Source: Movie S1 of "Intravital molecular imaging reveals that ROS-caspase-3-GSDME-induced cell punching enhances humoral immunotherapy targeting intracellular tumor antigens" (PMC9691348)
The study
The authors immunise mice against tfRFP, a far-red fluorescent protein that serves as a model antigen inside tumour cells. They then inject tfRFP-expressing B16 melanoma cells (tfRFP-B16) via the spleen so that they reach the liver, and use imaging in living mice to study how the immune response acts on these cells.

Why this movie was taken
It is a high-resolution view of a tfRFP-B16 metastasis in the liver of a living tfRFP-immunised CXCR6-GFP/+ mouse, on Day 3 after tumour cell injection. Green: CXCR6-GFP immune cells (mostly iNKT cells, also NK cells and some T cells). Magenta: tfRFP, from the tumour cells, including any tfRFP-containing material outside intact cells. Single panel, 60×/1.42 NA oil objective. A white arrow marks one spot; the caption does not explain it. The printed clock runs from 00:00 to 09:58, most likely min:s, over 412 frames (about 1.5 s apart if so). Scale bar 20 µm.

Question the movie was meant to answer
What do the tumour cells, the tfRFP signal and the CXCR6-GFP cells look like in the metastasis at this stage, and how do they behave over time?

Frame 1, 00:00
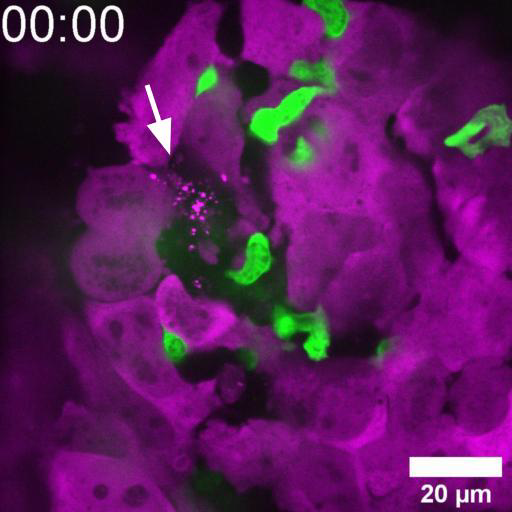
In this liver metastasis, tfRFP-B16 melanoma cells have packed into a nearly continuous mass, with CXCR6-GFP lymphocytes threaded into the narrow spaces between them. tfRFP fills the tumour cytoplasm, so a diffuse signal with smooth, continuous edges reports cells that still hold their contents. CXCR6-GFP marks mostly iNKT cells, with NK and some T cells; in normal liver these patrol the sinusoids by crawling. Because the mouse was immunised against tfRFP, antibodies and primed T cells could both be acting, and the movie tests how tumour and immune cells behave under that response.

Most tumour cells look intact, and growth probably continues: two rounded, joined lobes at the tumour edge each carry a dark bar across the axis joining them, as expected of separating chromosomes in late mitosis. Several lymphocytes are elongated or bent, shapes typical of crawling, and some touch tumour cells, but contact alone does not show killing.

Near the arrow, tfRFP is instead concentrated in a cluster of bright puncta, up to about 2 µm, within a zone lacking diffuse tfRFP. They may be tumour-derived material inside an unlabelled phagocyte, or free fragments and vesicles. Whether they move together, as cargo inside one cell would, should help distinguish these.

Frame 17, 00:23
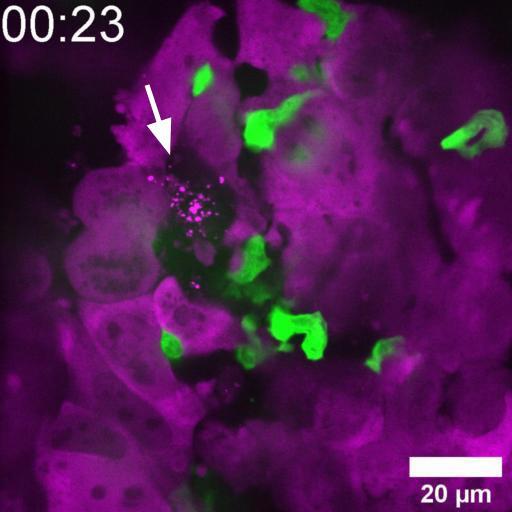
The metastasis holds steady over these 23 seconds. Tumour cells keep their smooth edges and diffuse cytoplasmic tfRFP, so none visibly ruptures. The lymphocytes seem to widen, fade or emerge, but most of these changes reverse and recur together with tumour-cell outlines, as expected when breathing or pulse moves the liver through the focal plane. They are therefore not evidence of crawling or killing.

The tfRFP puncta near the arrow largely keep their arrangement and shift with the neighbouring tumour cells. They are thus not being washed away by flow, which fits cargo held inside one cell, although debris trapped between cells would look similar over so short a time. The faint GFP-channel haze around and below them could be a weakly labelled or autofluorescent phagocyte, or an out-of-focus lymphocyte. A few more puncta beyond the tumour edge probably lie at another depth rather than being newly released. The chromosome bars in the dividing lobes do not measurably separate.

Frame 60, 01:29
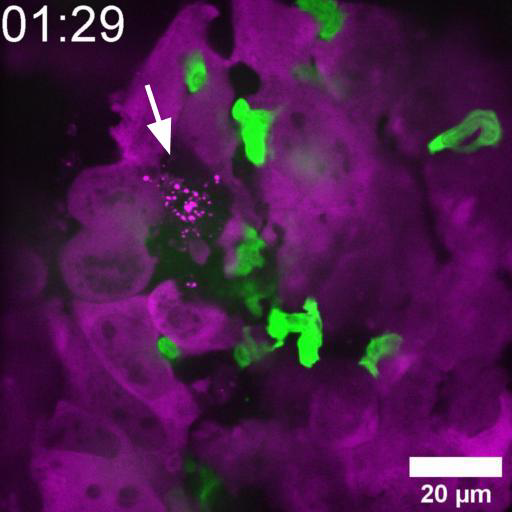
CXCR6-GFP lymphocytes now actively remodel while the tumour cells beside them stay still. The one in the cleft near the punctate zone draws in a roughly 12 µm process that reached between tumour cells, puts out a rounded lobe on its opposite upper side, then lengthens its body about 4 µm down the cleft. These steps build progressively and exceed the small shared tissue drift, so they are not breathing motion. Probably actin-driven protrusion and myosin-driven retraction are redirecting the cell along the easier path. The bent lymphocyte below also raises a new protrusion, and the hooked cell, deeper in the tumour, extends its narrow tip slightly. This looks like local probing, with little net travel.

No neighbouring tumour cell visibly loses tfRFP or ruptures. The puncta keep their arrangement and drift with the tissue, so retention continues, still without proof of a phagocyte. The paired tumour lobes appear to be dividing: both keep their chromosome bars, about 14 µm apart, and the neck between them narrows from about 14.5 to 13.5 µm as a notch deepens on the outer side. This suits a cleavage furrow after chromosome separation.

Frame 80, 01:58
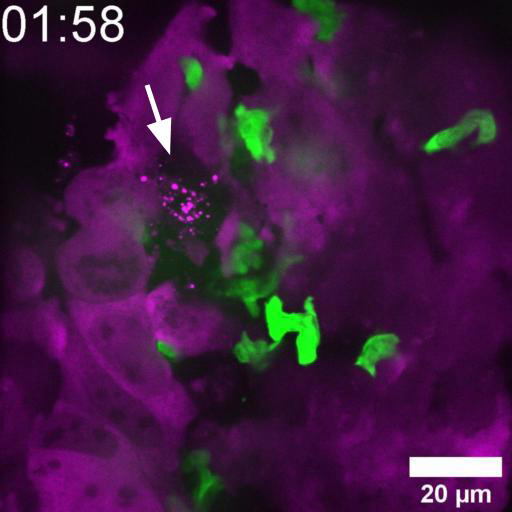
The bent CXCR6-GFP lymphocyte keeps reshaping in place. Its left arm rises about 2 µm into an upright lobe while the prong on its right arm thins, in small steps over the interval. Local protrusion balanced by retraction, probably actomyosin-driven, would let it test gaps between tumour cells without moving its body. The cleft lymphocyte gradually draws its new rounded lobe back into its body, so that lobe was not the start of migration. Its ragged outline at 01:58 appears abruptly together with changes in tumour cells, so focus shift explains it better.

The same shift reveals a thin, weakly GFP-positive sheet below and beside the punctate zone. It was faintly visible earlier in the interval, so it more likely belongs to a spread cell at a slightly different depth than to a newly formed process.

The puncta remain clustered, and no tumour cell visibly loses tfRFP. The paired tumour lobes still hold one chromosome bar each, about 14 µm apart, with the notch between them kept. In dividing mammalian cells RhoA and actin drive such a furrow inward (PMC3672163); here the neck narrows only slightly.

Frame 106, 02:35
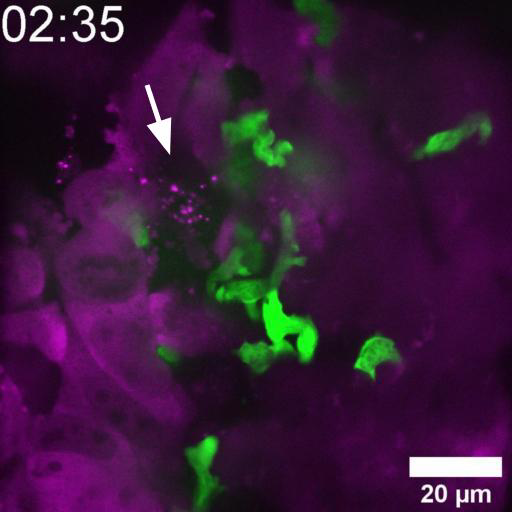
The CXCR6-GFP lymphocytes keep probing while staying in place. The bent cell withdraws the roughly 5 µm prong from its right arm, mostly between 02:03 and 02:22, completing the thinning noted earlier. Over the same period the cleft cell's lower end narrows and curls outward, advancing about 4 µm between tumour cells. The hooked cell's pointed tip also creeps forward slightly. Probably actin-driven protrusion in one place is matched by contraction elsewhere, so each cell samples new gaps with little net travel.

Below the punctate zone, the weakly GFP-positive sheet now resolves into folded borders, with a branched process about 15 µm long next to it. This fits spread or branched cell(s), but faint parts were already visible and the process brightens unevenly while another lymphocyte fades, so focal drift explains much of its apparent growth.

The same drift can account for the puncta dimming, as their arrangement persists; it is not evidence of degradation. The furrow between the paired tumour lobes keeps closing, the neck narrowing from about 13 to 12 µm, while their chromosome bars stay apart. No tumour cell visibly ruptures.

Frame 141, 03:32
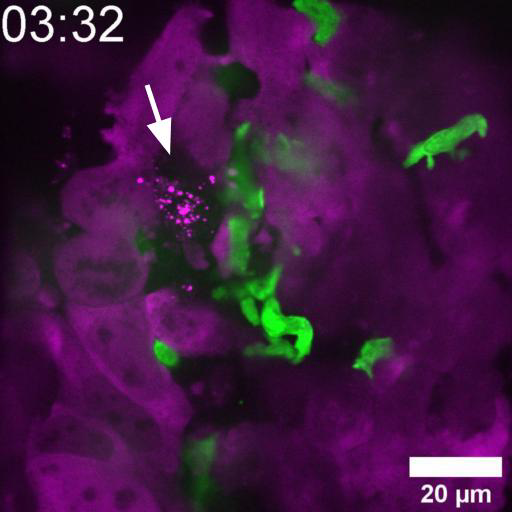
The bent CXCR6-GFP lymphocyte now extends its upright lobe about 5 µm further into the cleft. The lobe rises steadily, broadens by 03:02 and is forked by 03:22, ending against or just over the weaker GFP-positive cell above. Because this growth continues through focal changes while the body stays put, it is probably actin-driven probing rather than migration; contact with the neighbour is uncertain at this resolution.

Most other changes begin abruptly after 03:02, partly reverse at 03:22 and return by 03:32 across both cell types, so the tissue is shifting through focus. The new plane shows tumour cells still retaining diffuse tfRFP, and a GFP-positive column beside the punctate zone.

The puncta look brighter and more numerous without rearranging, so the cluster has depth. This suits vesicles packed inside an unlabelled phagocyte, though trapped debris remains possible. Two paler tfRFP spots overlie the GFP column, which could mean uptake or simple overlap. Another punctum below was probably revealed, not released. The dividing tumour pair furrows further: its neck shrinks from about 12 to 10.5 µm, mostly from the outer side, with a chromosome bar retained in each lobe.

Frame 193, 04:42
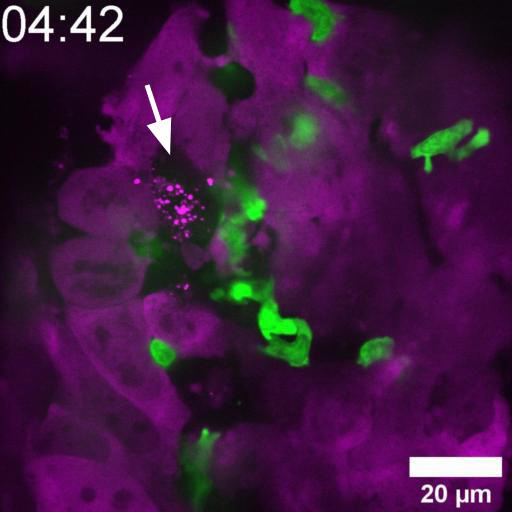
A tumour cell is dividing beside the punctate zone. The neck between its two lobes has narrowed from about 10.5 to 9 µm over this interval, and the outer notch has sharpened into a narrow cleft. Each lobe holds its own dark chromosome mass, the two about 15 µm apart, so the lobes are daughters in late division, probably being pinched apart by an actomyosin ring. The fainter second band in the lower lobe, about 5 µm beyond its main bar, was present from the start and is not a new chromosome separation.

The CXCR6-GFP lymphocytes keep remodelling. The bent cell's tall upright process shortens while a compact bright lobe forms nearby, suggesting withdrawal, though cells overlap there. The hooked cell's tip separates optically from its body into a parallel lobe, probably by folding back; a second cell is possible. The small lymphocyte to its lower side loses its spikes and rounds up, consistent with retraction.

The puncta hold their arrangement, with no sign of dispersal. The two paler tfRFP spots fade along with the GFP column over which they lay, so focal drift explains this better than digestion. No tumour cell visibly ruptures.

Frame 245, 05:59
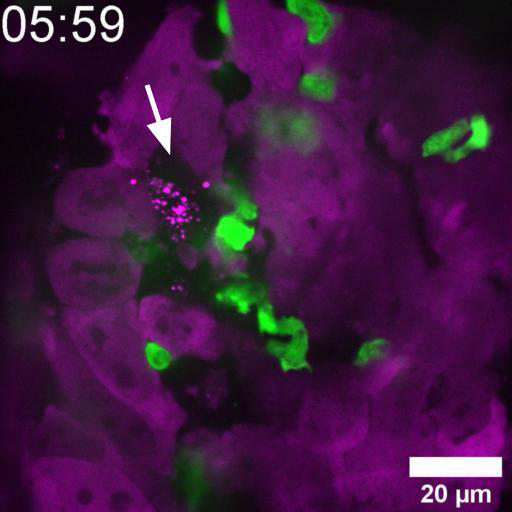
A CXCR6-GFP lymphocyte is probably squeezing into the imaged plane beside the punctate zone. A small bright lobe appears there by 05:22 and fills out, mainly after 05:34, into a compact body about 8 µm across. It keeps growing while other cells sharpen and then blur, so focal drift alone is a poor explanation. The compact lobe below becomes ragged and dims after 05:34, but no visible bridge shows that the same cell moved up. The newcomer stays a few micrometres from the puncta, which hold their arrangement, so nothing here shows uptake or release.

The hooked lymphocyte withdraws its downward spike by 05:34, and its parallel lobe rejoins the body in a loop, favouring one folded cell. Near the top, a GFP-positive process brightens in a tumour cleft, perhaps another cell arriving.

The dividing tumour cell advances through cytokinesis: the neck joining its daughters shrinks from about 9 to 7 µm as the cleft cuts inward from the outer side. Their chromosome masses stay about 15 µm apart, as expected once separation is complete. No tumour cell visibly ruptures.

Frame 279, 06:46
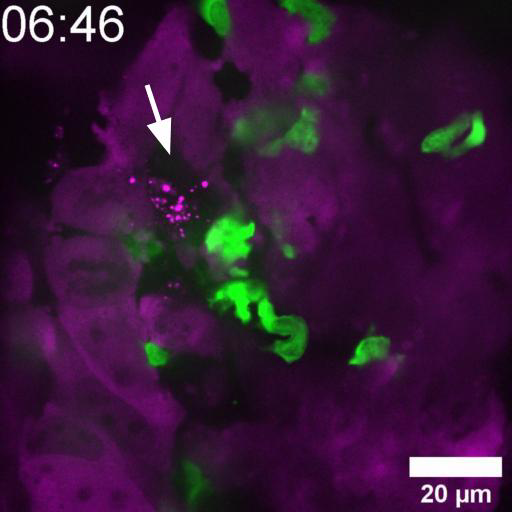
The newly arrived CXCR6-GFP lymphocyte is now spreading beside the punctate zone. Its compact body broadens from about 8 to 10 µm, mainly between 06:15 and 06:31, as its near edge advances about 2 µm toward the puncta and lobes form on its opposite and lower sides. The growth persists while other cells sharpen and blur, so probably actin-driven spreading contributes, although more of the cell may also be entering the plane. A narrow gap remains, with no visible uptake. The compact lobe below it also puts out downward prongs.

The bent lymphocyte draws in its lower spikes by about 06:31, leaving a smooth hook, so local probing continues. The GFP-positive process in the upper cleft widens into a cell body, supporting another cell entering the plane. The looped lymphocyte deeper in the tumour sharpens, blurs and sharpens again, which is focal movement.

The smaller puncta thin out while the larger ones hold position; the same movement explains this without invoking degradation. The tumour cell's furrow deepens, leaving a neck of roughly 5 µm between its daughters. No tumour cell visibly ruptures.

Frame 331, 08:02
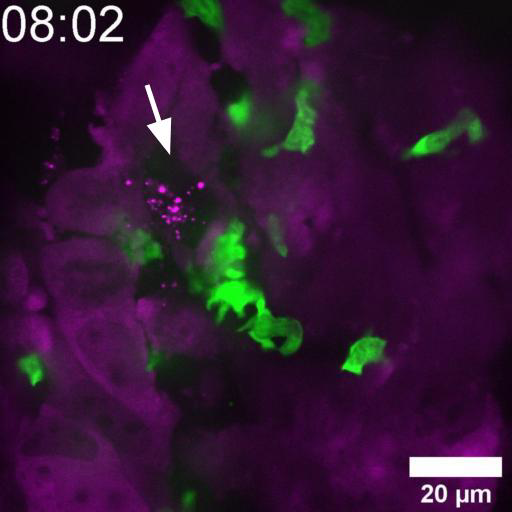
The CXCR6-GFP lymphocyte beside the punctate zone reverses its spread. From about 07:26 its edge facing the puncta fades and recedes, and by 08:02 the bright body is a column about 6 µm wide. The puncta stay sharp in their old arrangement, so whole-field defocus is a poor explanation; probably the cell retracts or moves in depth. The approach produced no visible uptake or scattering. Below it, the compact lobe remodels its downward prongs, while the bent cell's hook sends thin extensions toward it. They seem to touch, but could overlap or belong to one cell.

Deeper in the tumour, the looped lymphocyte narrows, and its pointed end advances 2–3 µm beyond tissue drift, which is real elongation. Another lymphocyte appears at the tumour's outer side by 07:39, and a compact bright one in the upper cleft by 07:27, while the small one across the tumour strip shrinks to a sliver; all may be crossing the plane.

The tumour cell's division nears completion: the cleft now spans most of the interface, leaving a contact of about 3 µm between the daughters. No tumour cell visibly ruptures.

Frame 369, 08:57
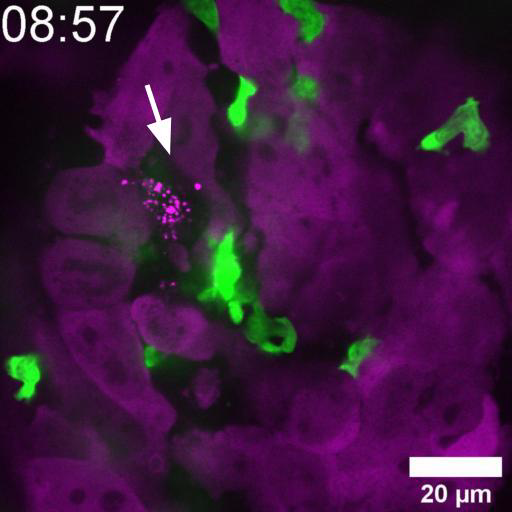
The looped CXCR6-GFP lymphocyte deeper in the tumour reverses its advance: its pointed end draws back about 3 µm and becomes blunt, in steady steps beyond tissue drift. Probably actomyosin contraction withdraws a probing front. The lymphocyte in the upper cleft gains an upward process from 08:31, likely extension into the gap, although focal drift could also reveal it.

After 08:49 the plane shifts abruptly, sharpening tumour cells across the metastasis while other lymphocytes fade. The pronged lobe beside the bent cell loses its prongs then, so this is not proof of retraction. The column beside the puncta and that lobe had already blended by 08:39 and now look like one spindle, so separating newcomer and pronged lobe as two cells is less secure.

This plane shows many smaller tfRFP puncta packed around the persistent large ones, as vesicles inside one cell or a pocket of trapped debris would appear. A small, ragged tfRFP body in the gap below could be a tumour fragment; a similar body lay there at 00:00, so it was revealed rather than shed. Neighbouring tumour cells stay intact. The dividing cell's daughters are now separated by a clear dark cleft, joined or touching only at their inner side.

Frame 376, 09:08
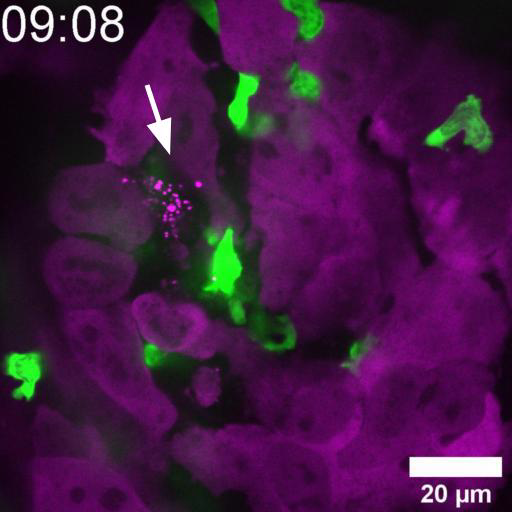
A tfRFP punctum less than 1 µm across now coincides with the CXCR6-GFP spindle beside the punctate zone, near its lower edge. It appears within about a second of 08:57 and then keeps its place on the cell through 09:08, so it is more than a one-frame flicker. The sudden onset, as the tissue continues to shift through focus, suggests it was revealed rather than captured at that moment. The lymphocyte may carry tumour-derived material on its surface or inside it, but a particle lying just above or below would look the same. No punctum is seen travelling from the main cluster to this cell.

The other lymphocytes mostly change by focus: the small one across the tumour strip fades while tumour boundaries sharpen. The smaller puncta thin out but the large ones hold position, so this does not show digestion. The ragged tfRFP body also stays in the gap without shedding visible fragments. Tumour cells keep diffuse tfRFP, and the two daughters of the recent division hold their cleft and separate chromosome masses.

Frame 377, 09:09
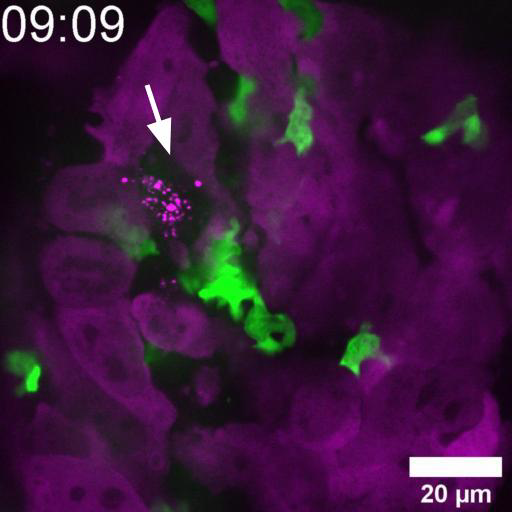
The metastasis itself changes little in this second; the tissue jumps to another depth, since lymphocytes far apart appear, fade or change outline together, faster than crawling could manage. The jump is still informative. The downward CXCR6-GFP prongs are back below a dimmer upper column, so their loss after 08:49 was focal, and the apparent single spindle was probably one level through a taller cell or two stacked cells. The pronged lobe and the bent cell's hook now look continuous, through contact, overlap or because they are one cell.

The tfRFP punctum on the spindle is no longer visible; a particle left at another depth explains this better than digestion or release, and uptake remains unproven. In the main cluster, the large puncta hold position while more small ones appear on its outer side, so the cluster extends through depth. Neighbouring tumour cells keep diffuse tfRFP. The cleft between the daughter tumour cells stays open through this jump, so it is a real division between cells and not a product of focus.

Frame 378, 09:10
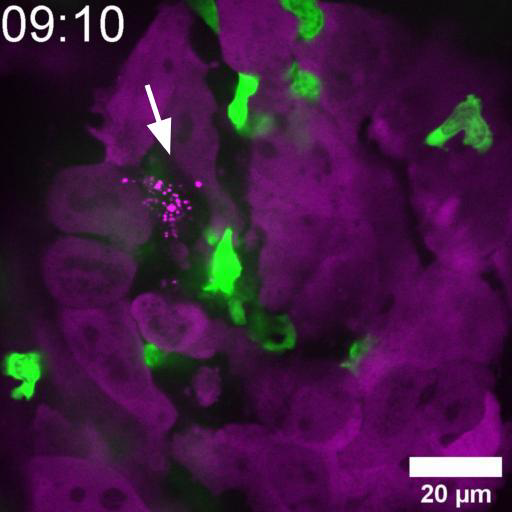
The metastasis returns to roughly the depth seen at 09:08, with no clear biological change in this second. The CXCR6-GFP prongs beside the bent cell vanish and the spindle next to the punctate zone reappears. Lymphocytes in the upper cleft and at the tumour's outer side brighten and sharpen, while the one across the tumour strip shrinks again. Cells this far apart could not all remodel at once, so the tissue has moved through focus. Spindle and prongs are therefore alternating levels of a tall cell or stacked cells, as suggested at 09:09.

A pale spot is again visible near the spindle's lower edge, where the tfRFP punctum lay before. If it is the same particle, it stayed with this level of the cell rather than being digested or shed, but whether it is inside, attached or merely overlapping remains open.

In the main cluster the large puncta keep their places as some outer small ones fade, so the material stays in place. Neighbouring tumour cells keep diffuse tfRFP, and the daughter tumour cells remain separated by their cleft.

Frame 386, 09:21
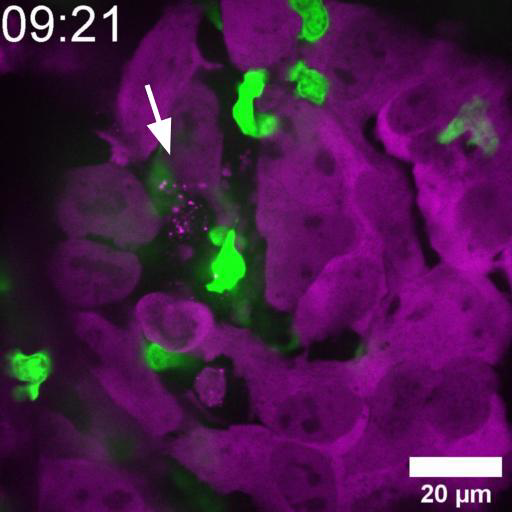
The metastasis slides to another depth, gradually at first and then quickly by 09:20, so this interval mainly gives another level through the same cells. Deeper in the tumour, smooth cell borders and dark nuclear or vacuolar areas come into view within continuous diffuse tfRFP, supporting intact tumour cells. At this level the recent division shows as two rounded daughters with a boundary across nearly their whole interface, each with a dark chromosome mass, so the furrow has cut through more than one plane.

The large puncta fade together, leaving finer ones beside a stronger, weakly GFP-positive process. A cluster spread through depth explains this better than digestion, but whether that process belongs to a cell holding it is unclear. Faint tfRFP specks also appear in the cleft above, probably revealed. The spot on the CXCR6-GFP spindle remains, so association is more consistent, though uptake is unproven.

The ragged tfRFP body is now a compact particle about 7–8 µm across, studded with puncta and isolated in a dark space. It could be an apoptotic fragment, but its formation was not seen. The upper-cleft lymphocyte's side lobe sharpens from existing haze, so it is not clearly a new protrusion.

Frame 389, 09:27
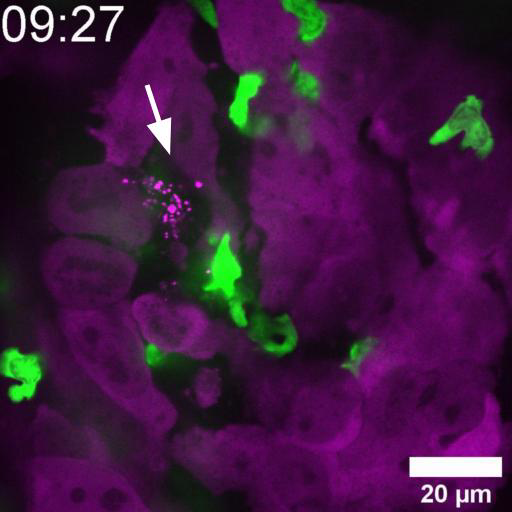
The metastasis swings back through focus, mostly by 09:24, showing a different level of the same cells rather than a new response. The large tfRFP puncta return within seconds, still clustered, so their fading at 09:21 was not digestion. The outermost puncta now lie about 16 µm apart, one at the edge of the neighbouring tumour cell. A spread phagocyte could hold them all, but some may be debris outside it.

The spot on the CXCR6-GFP spindle drifts with the tissue but now lies at or just beyond the cell's edge, where the lymphocyte's outline has narrowed. That favours attached or adjacent material over internalised cargo and weakens the case for uptake. Below, the spindle's tail and the bent cell's loop reappear together, again a depth effect.

Deeper tumour cells dim and lose sharp borders over a broad area, which fits defocus better than tfRFP leakage. The two daughter tumour cells keep their cleft and one main chromosome mass each; the fainter second band in the lower one comes and goes with depth.

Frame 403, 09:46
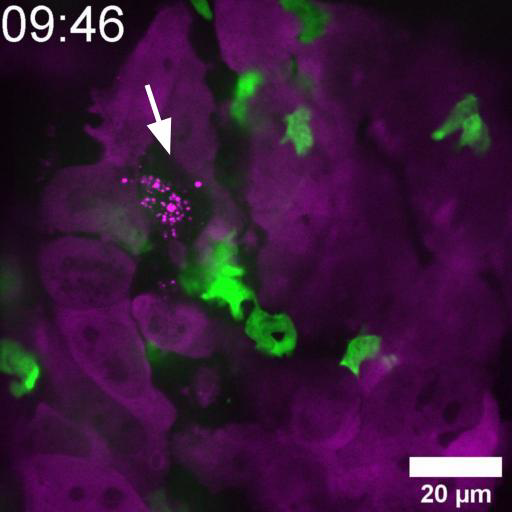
The metastasis shifts briefly in depth at 09:42, swings back, and by 09:46 jumps again. Before that the CXCR6-GFP cells barely change outline, so their probing is slow or paused, and the sudden remodelling at 09:46 is mostly a new level through the same cells. There the spindle gives way to ragged prongs, and the bent cell's hook appears as a nearly closed ring around a small tfRFP-free space, so it may fold on itself or curl around something unlabelled. A spiky lymphocyte sharpens where only haze lay over the large tumour mass, so it was already there rather than newly arrived.

The spot beside the spindle fades by about 09:36 while that cell and the large puncta stay sharp. Small depth changes or slight movement of the particle could explain this; uptake remains unproven.

More small puncta now surround the persistent large ones, again showing depth in the cluster. Neighbouring tumour cells keep diffuse tfRFP, and the daughter tumour cells stay divided by their cleft.

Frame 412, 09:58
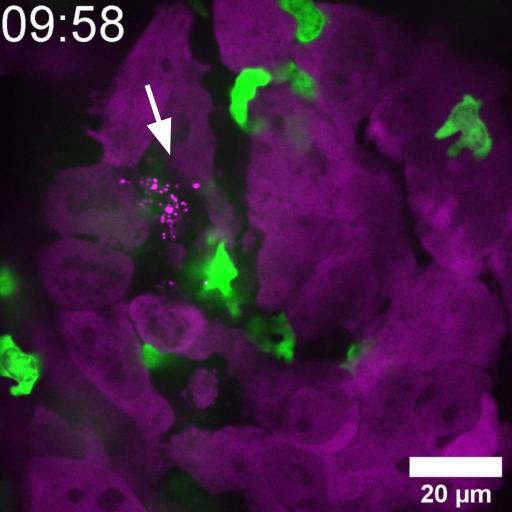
The metastasis jumps back through focus within about 2 seconds of 09:46, then stays nearly still. Cells far apart change together: the spiky lymphocyte over the tumour mass fades to haze, the upper-cleft cell sharpens into a crescent and the spindle replaces the prongs. Over the next 10 seconds the CXCR6-GFP cells hardly change outline, so probing is again slow.

The small spot returns at the spindle's lower edge, faintly at first and clearest by 09:58. Its fading near 09:36 was therefore probably a depth effect, not loss. Its edge position suits material attached to or lying beside the lymphocyte, and uptake remains unproven.

The outermost large puncta end about 16 µm apart, as they began, while many small ones come and go with depth. The material is held in place, in a phagocyte or as trapped debris; no membrane marker decides. The compact tfRFP particle is still isolated, possibly an apoptotic fragment. No tumour cell visibly ruptured. One instead divided in two: its neck of about 14.5 µm at the start is now a cleft, with the daughters touching only at their inner side. Lymphocyte contact here brought no visible killing within the movie.

